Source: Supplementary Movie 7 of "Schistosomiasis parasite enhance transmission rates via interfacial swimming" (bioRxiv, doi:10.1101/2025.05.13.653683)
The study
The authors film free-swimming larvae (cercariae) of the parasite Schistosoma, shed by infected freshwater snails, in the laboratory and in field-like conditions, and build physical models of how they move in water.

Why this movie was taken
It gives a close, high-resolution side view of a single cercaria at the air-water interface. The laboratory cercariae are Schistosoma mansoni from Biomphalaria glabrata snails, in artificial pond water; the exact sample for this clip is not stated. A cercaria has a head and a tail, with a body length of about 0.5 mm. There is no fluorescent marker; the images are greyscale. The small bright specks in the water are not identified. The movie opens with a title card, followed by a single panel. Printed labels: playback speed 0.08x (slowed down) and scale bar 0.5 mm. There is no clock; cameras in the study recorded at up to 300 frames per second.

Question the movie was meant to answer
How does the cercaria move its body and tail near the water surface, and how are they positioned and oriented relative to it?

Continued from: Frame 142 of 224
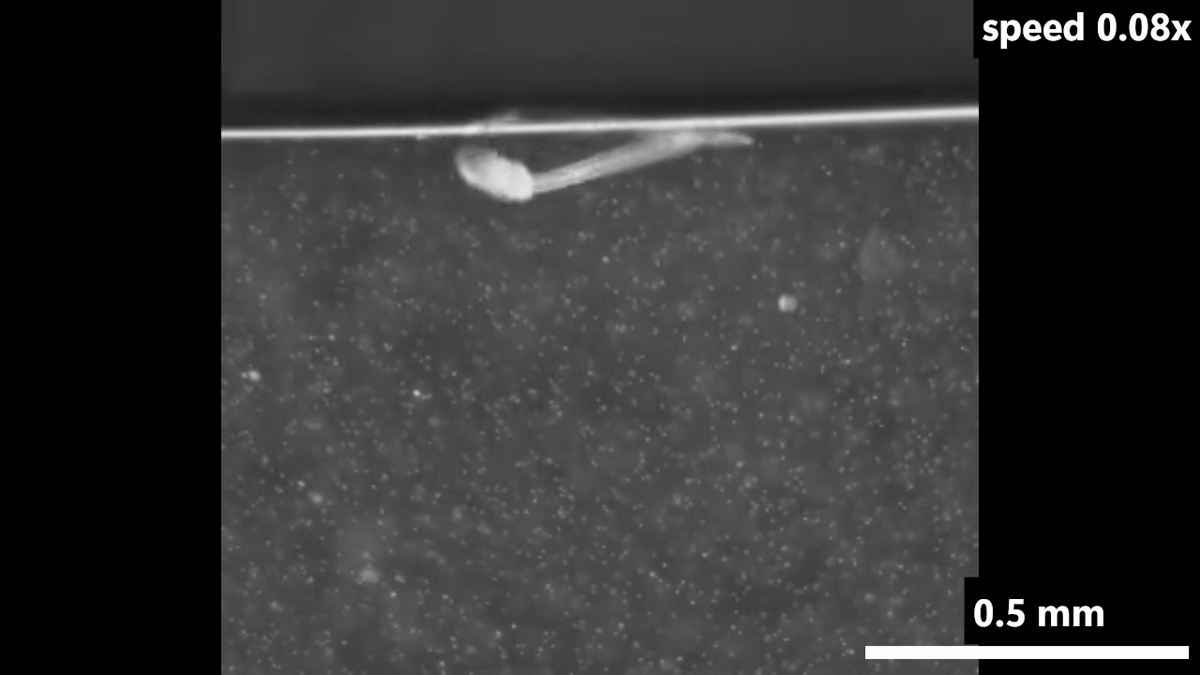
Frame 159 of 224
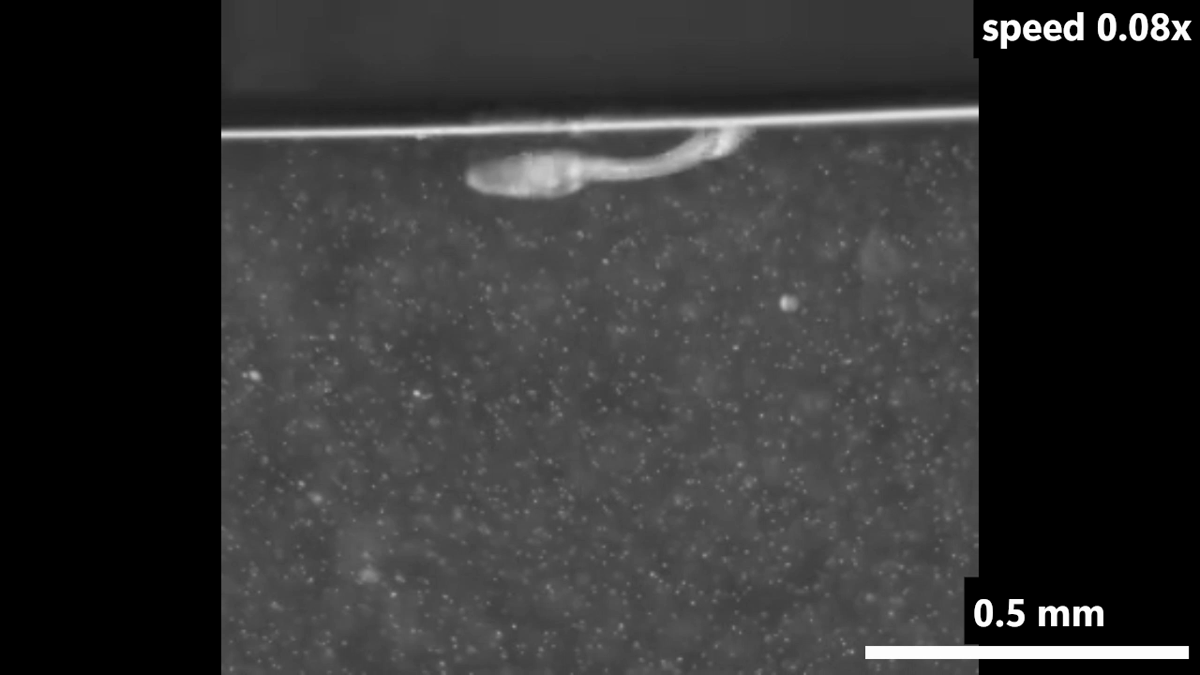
The cercaria carries its tail through the opposite half-stroke and starts the next bend toward the surface, hauling its head along beneath the interface. As the head levels, its front slips back about 0.03 mm while the head-tail junction moves tailward. The tail end draws headward about 0.07 mm and stops as the furcae swing crosswise into another T. With that end held nearly still, the head's front completes an advance of nearly 0.1 mm, a little over half of which is lost when the tail re-extends. The junction finishes about 0.08 mm tailward, partly because the beat phase differs.

After the T, the tail shows a sharp far segment lying across a dim, broad base. This strengthens the case for a bend toward or away from the viewer, so the beat is probably three-dimensional rather than confined to the plane seen here.

The head shortens, then lengthens, again in step with the tail, though its transverse ridges appear before it shortens. The posture recurs about 29 frames, or 24 distinct images, after its last appearance, supporting steady beating at about 12.5 per second (assuming 300 per second).

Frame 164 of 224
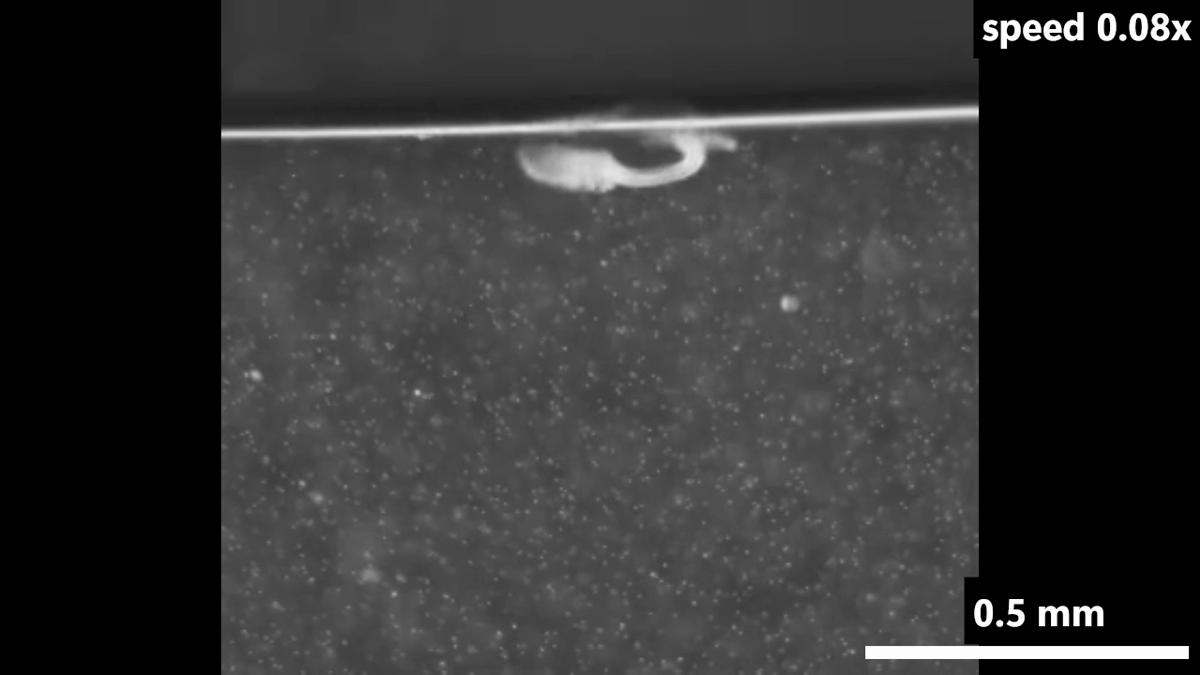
The cercaria pulls itself through another bending stroke, drawing its head up behind a tail end that slips only slightly. Over about 13 ms (assuming 300 images per second), the shallow tail curve tightens into a hook and the head's front advances roughly 0.08 mm tailward, fastest mid-stroke. The hook forms about one beat after the last one, so the rhythm holds.

The tailward furca swings from hanging down to nearly level while its tip stays almost in place, so it pivots as its base slides headward. Its blurred partner, probably the headward furca, then appears beneath the interface. This refines the anchor idea: the spread furcae probably grip by drag, perhaps aided by the surface. At this size and speed viscosity matters strongly, so a change in furcal drag between strokes could yield net travel.

The head shortens about 15%, mainly late, supplying roughly half of the front's late advance. Its front tips up but stays submerged, so body contraction or turning remains possible.

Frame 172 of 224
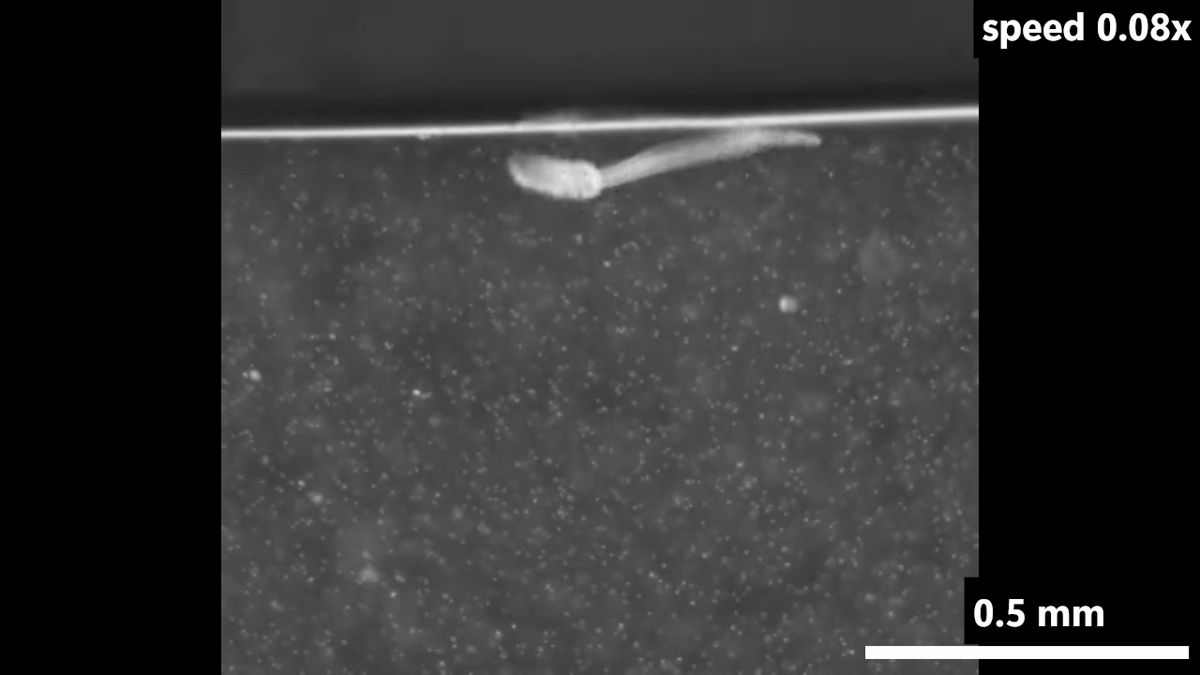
The cercaria holds its hook briefly, then straightens its tail and pushes the tail end forward, completing another step. At first the head keeps closing in: its front advances about 0.04 mm more tailward, tipping up to the interface, while the head-tail junction is pushed back and down by a similar distance. This advance overlaps the start of the tail's slide, so hauling and reaching are not cleanly separate phases. The stem then opens almost straight in roughly 10 ms (assuming 300 images per second), probably by elastic recoil or opposing muscle.

The furcal tip slides about 0.12 mm in all. The headward furca is still spread early in the slide but gone once a single taper forms, again placing folding after the slide begins. As the tip slows, the head levels and lengthens in view, and its front slips back about 0.055 mm from its furthest point, more than it gained in this interval. The head's lengthening nearly matches that loss, and the junction is already moving tailward again, so the front's slip exaggerates how far the whole larva is pushed back.

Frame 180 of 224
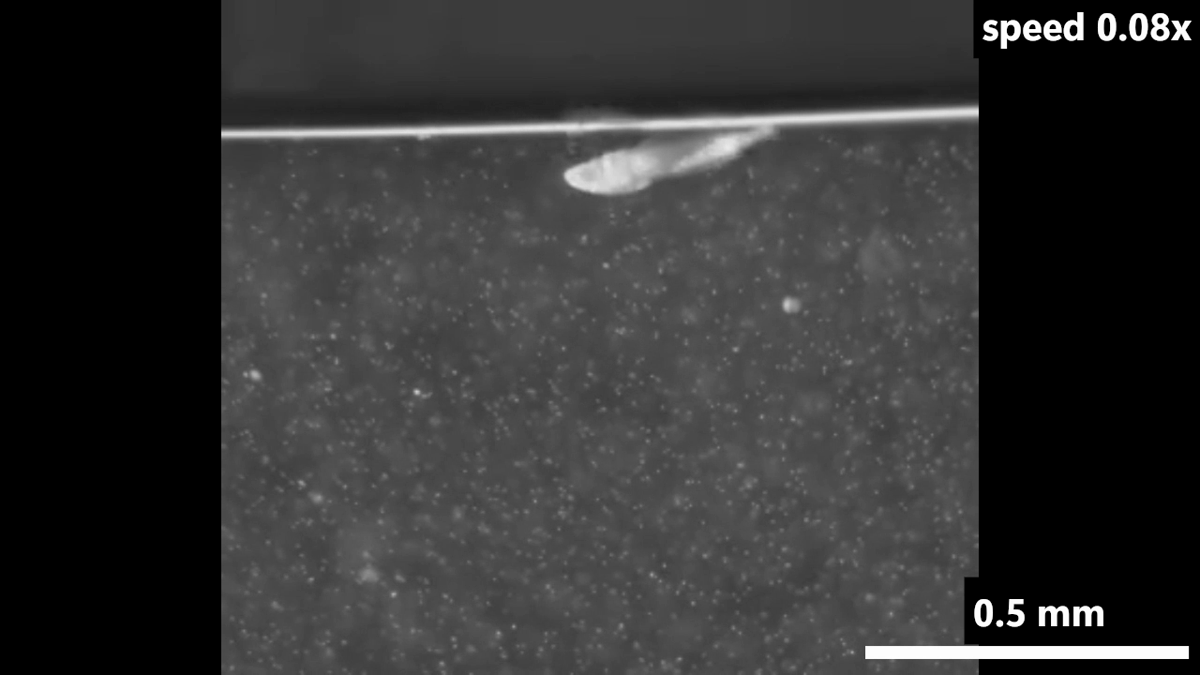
The cercaria swings its tail through the half-stroke opposite to the hook, and this stroke separates into two parts that overlap a little. In the first 10 ms or so (assuming 300 images per second), the head levels and its front slips slightly back before gaining about 0.03 mm, while the furcae fold down and the tail end draws about 0.075 mm headward. The end then nearly stops, and over about 13 ms the head is hauled another 0.065 mm tailward.

At the changeover the furcae form a short crossbar on the stem, close to the T posture known in S. mansoni; the tailward furca can be followed swinging down into it. Furcae held crosswise would resist slip by drag as the tail continues to bend, probably explaining why the head moves instead. The crossbar then gives way to a taper reaching the interface, and a sharp far segment overlies a dim base, again suggesting out-of-plane bending. The head shows transverse ridges from the start, at nearly full length, and later shortens about 15%, so turning or body contraction may contribute to its advance.

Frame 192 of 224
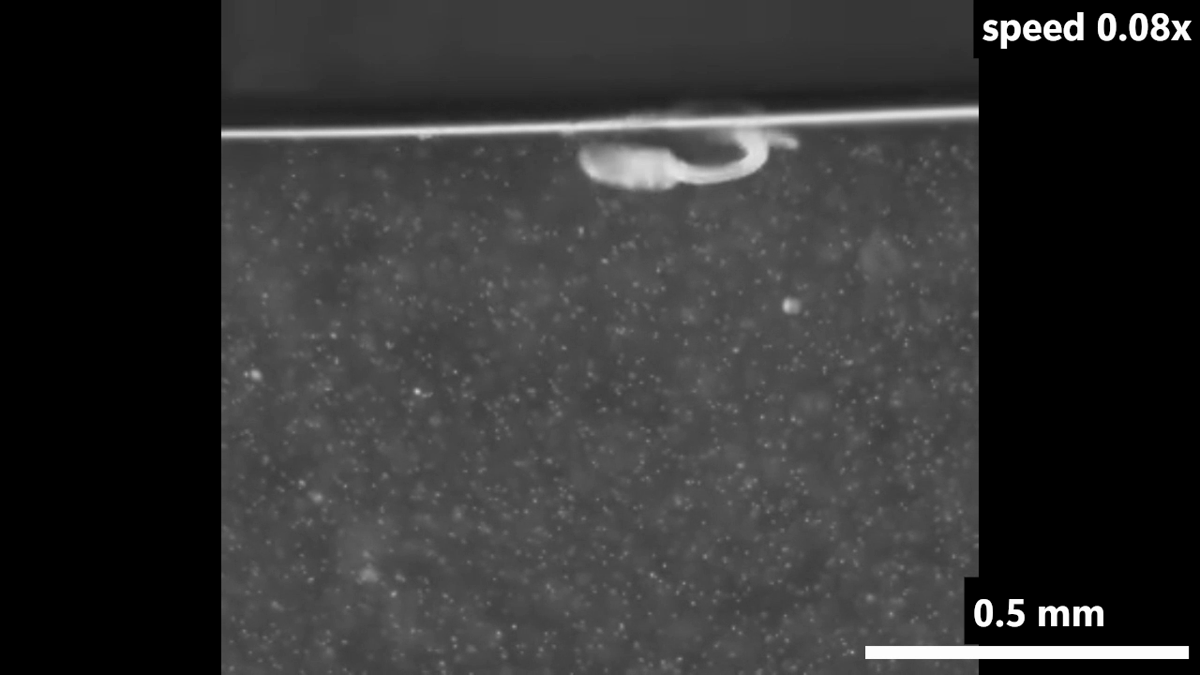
The cercaria finishes the opposite half-stroke by reaching its tail forward, then bends toward the surface and hauls its head after it. Over about 13 ms (assuming 300 images per second), the broad, dim tail base draws out into a straight stem, probably unbending from out of the viewing plane, and the tapered, probably folded furcae slide almost 0.1 mm tailward.

The head takes the recoil in two stages, as it did when the hook opened. First the head-tail junction is pushed back about 0.035 mm while the front barely moves; then the front slips back, about 0.055 mm in all, as the head lengthens. The front's loss in this phase is therefore largely head lengthening rather than whole-body backslip, whether by body-wall relaxation or turning back into view.

As the tail hollows, its end first draws headward with the head's front nearly still. The front then advances about 0.07 mm in 13 ms while the tailward furca swings level, its tip almost fixed, again consistent with a drag anchor. The hook recurs about one beat after the last, so the rhythm holds.

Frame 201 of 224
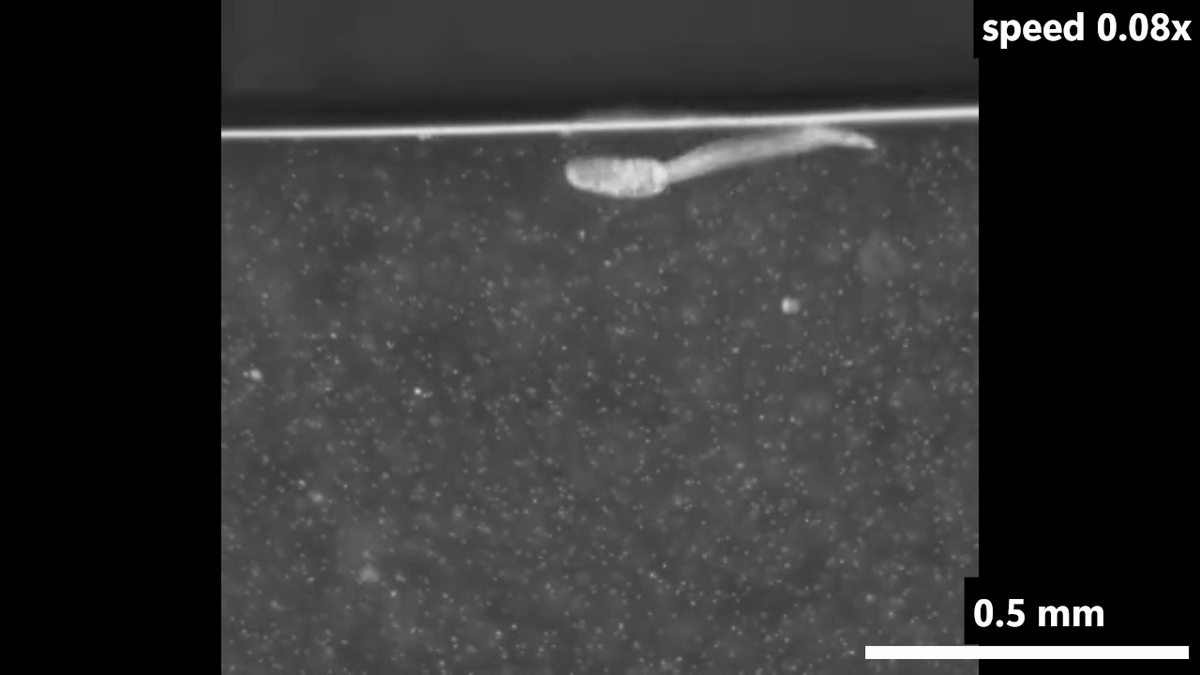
The cercaria releases its hook and reaches its tail forward, and the recoil costs the head's front more than it had just gained. The front first advances about 0.03 mm as the hook tightens slightly. The stem then opens almost straight in about 10 ms (assuming 300 images per second), probably by elastic recoil or opposing muscle, and the furcal tip ends about 0.12 mm further tailward. The headward furca is still spread early in that slide, but only a single downturned taper remains at the end, perhaps as the opposite bend begins.

Recoil pushes the head-tail junction back and steepens the head. The front then slips back about 0.055 mm from its furthest point, and as the tip slows the junction is already moving tailward again, by about 0.015 mm. Most of the front's loss is therefore the head levelling and lengthening in view, and the larva as a whole keeps more of the step than the head's front suggests. Transverse bands again show on a nearly full-length head.

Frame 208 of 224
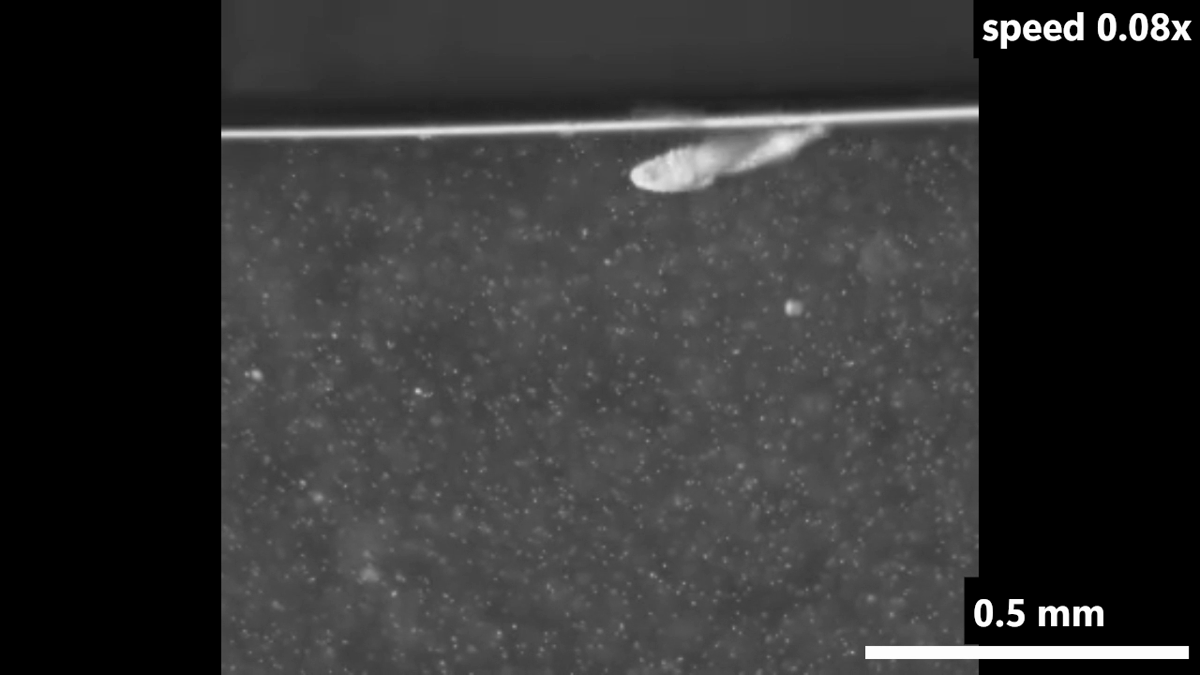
The cercaria drives its tail through the half-stroke opposite to the hook, and drawing in the tail end gives way to hauling the head forward. Over the first 7 ms or so (assuming 300 images per second), the furcae fold down and the tail end slides about 0.065 mm headward while the head's front advances only about 0.02 mm. The end then slows and stops at the interface, and the head keeps moving; about half of its 0.1 mm advance comes in the last 10 ms, with the end stationary. The two movements overlap a little, as in the last such stroke.

A crossbar forms as the end slows, again consistent with furcae resisting slip by drag. Its lower part then lengthens headward into the sharp segment over the dim base, so some of that bar may be the far tail foreshortened by out-of-plane bending. The head shortens about 15% as its front tilts down. The posture recurs 28 frames after its last appearance, so the rhythm holds.

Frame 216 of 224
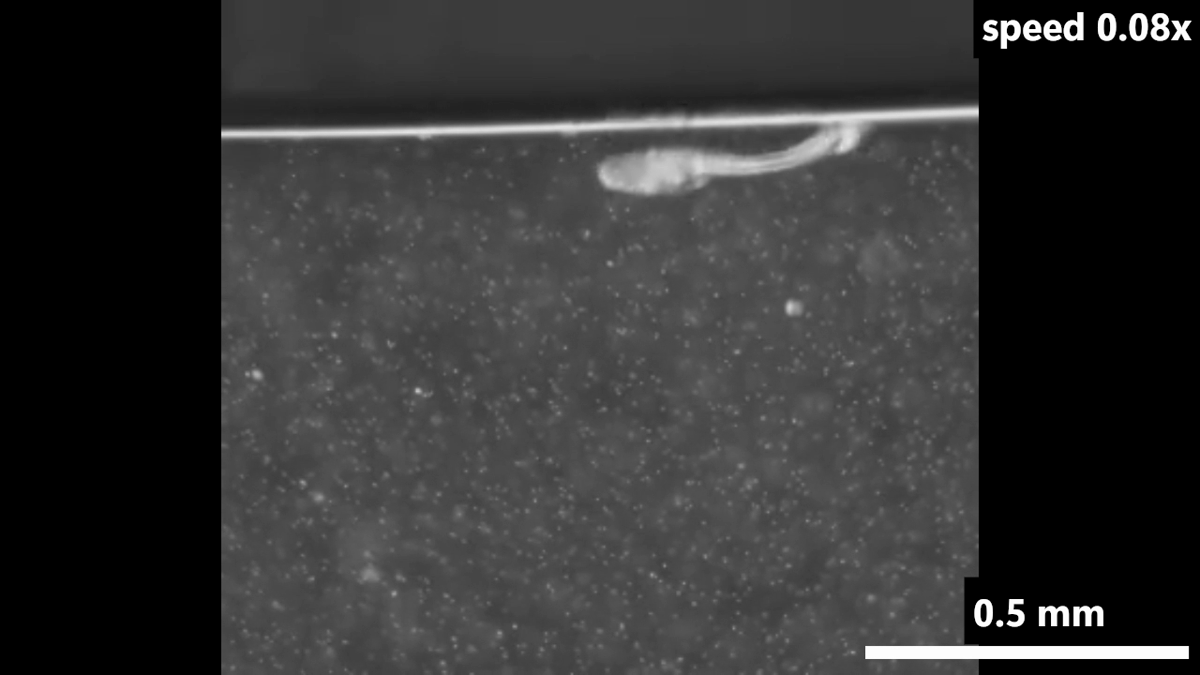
The cercaria finishes the half-stroke opposite to the hook by reaching its tail forward, then begins another bend toward the surface. Over about 17 ms (assuming 300 frames per second), the foreshortened tail draws out straight, probably unbending from out of the viewing plane, and its taper, probably the folded furcae, slides almost 0.1 mm tailward along the interface. The stem then narrows and hollows toward the surface while the tip turns down, as the furcae probably begin to fold out.

Recoil first pushes the head-tail junction back about 0.035 mm. The head's front holds, then slips back about 0.06 mm in 10 ms as the junction recovers. Nearly all that slip matches the head's lengthening in view, so the whole larva loses little ground. Because the head lengthens by more than half without visibly thinning, turning back into the viewing plane now looks likelier than body-wall relaxation.

The posture recurs 57 frames, or two beats, after one described earlier, so the rhythm holds.

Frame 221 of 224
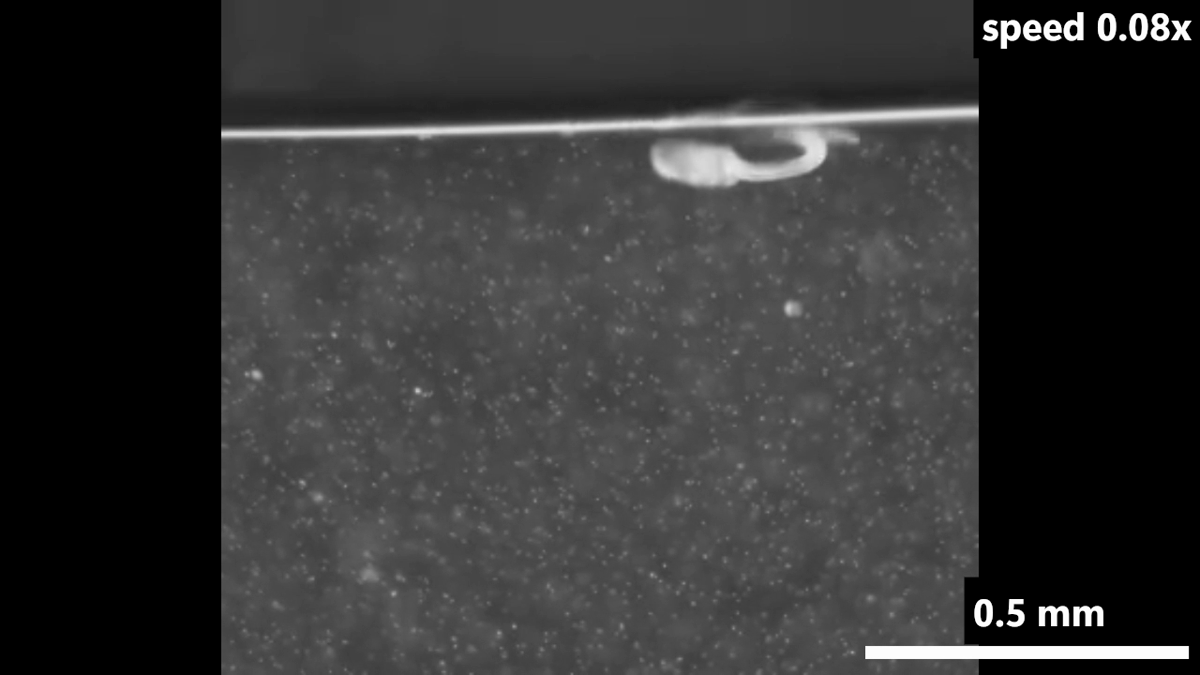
The cercaria makes another bend toward the surface and hauls its head up behind a nearly stationary tail tip. Over about 13 ms (assuming 300 images per second), the far tail tightens into a hook, probably as longitudinal muscle on its surface-facing side shortens. The head's front advances about 0.08 mm tailward, starting slowly and then moving steadily, and tips up while staying submerged.

The tailward furca swings from hanging down to nearly level, with its tip almost fixed while the head closes in. A blurred streak, probably its partner, appears late, pointing headward beneath the interface. This again fits spread furcae resisting slip by drag, though surface tension could add to the hold.

The head-tail junction advances about 0.05 mm, so roughly two-thirds of the front's gain is hauling. The rest matches the head's 15-20% shortening in view, from turning or body-wall contraction. The hook recurs 29 frames, or 24 distinct images, after the last, so the larva is still beating steadily at about 12.5 per second near the movie's end.

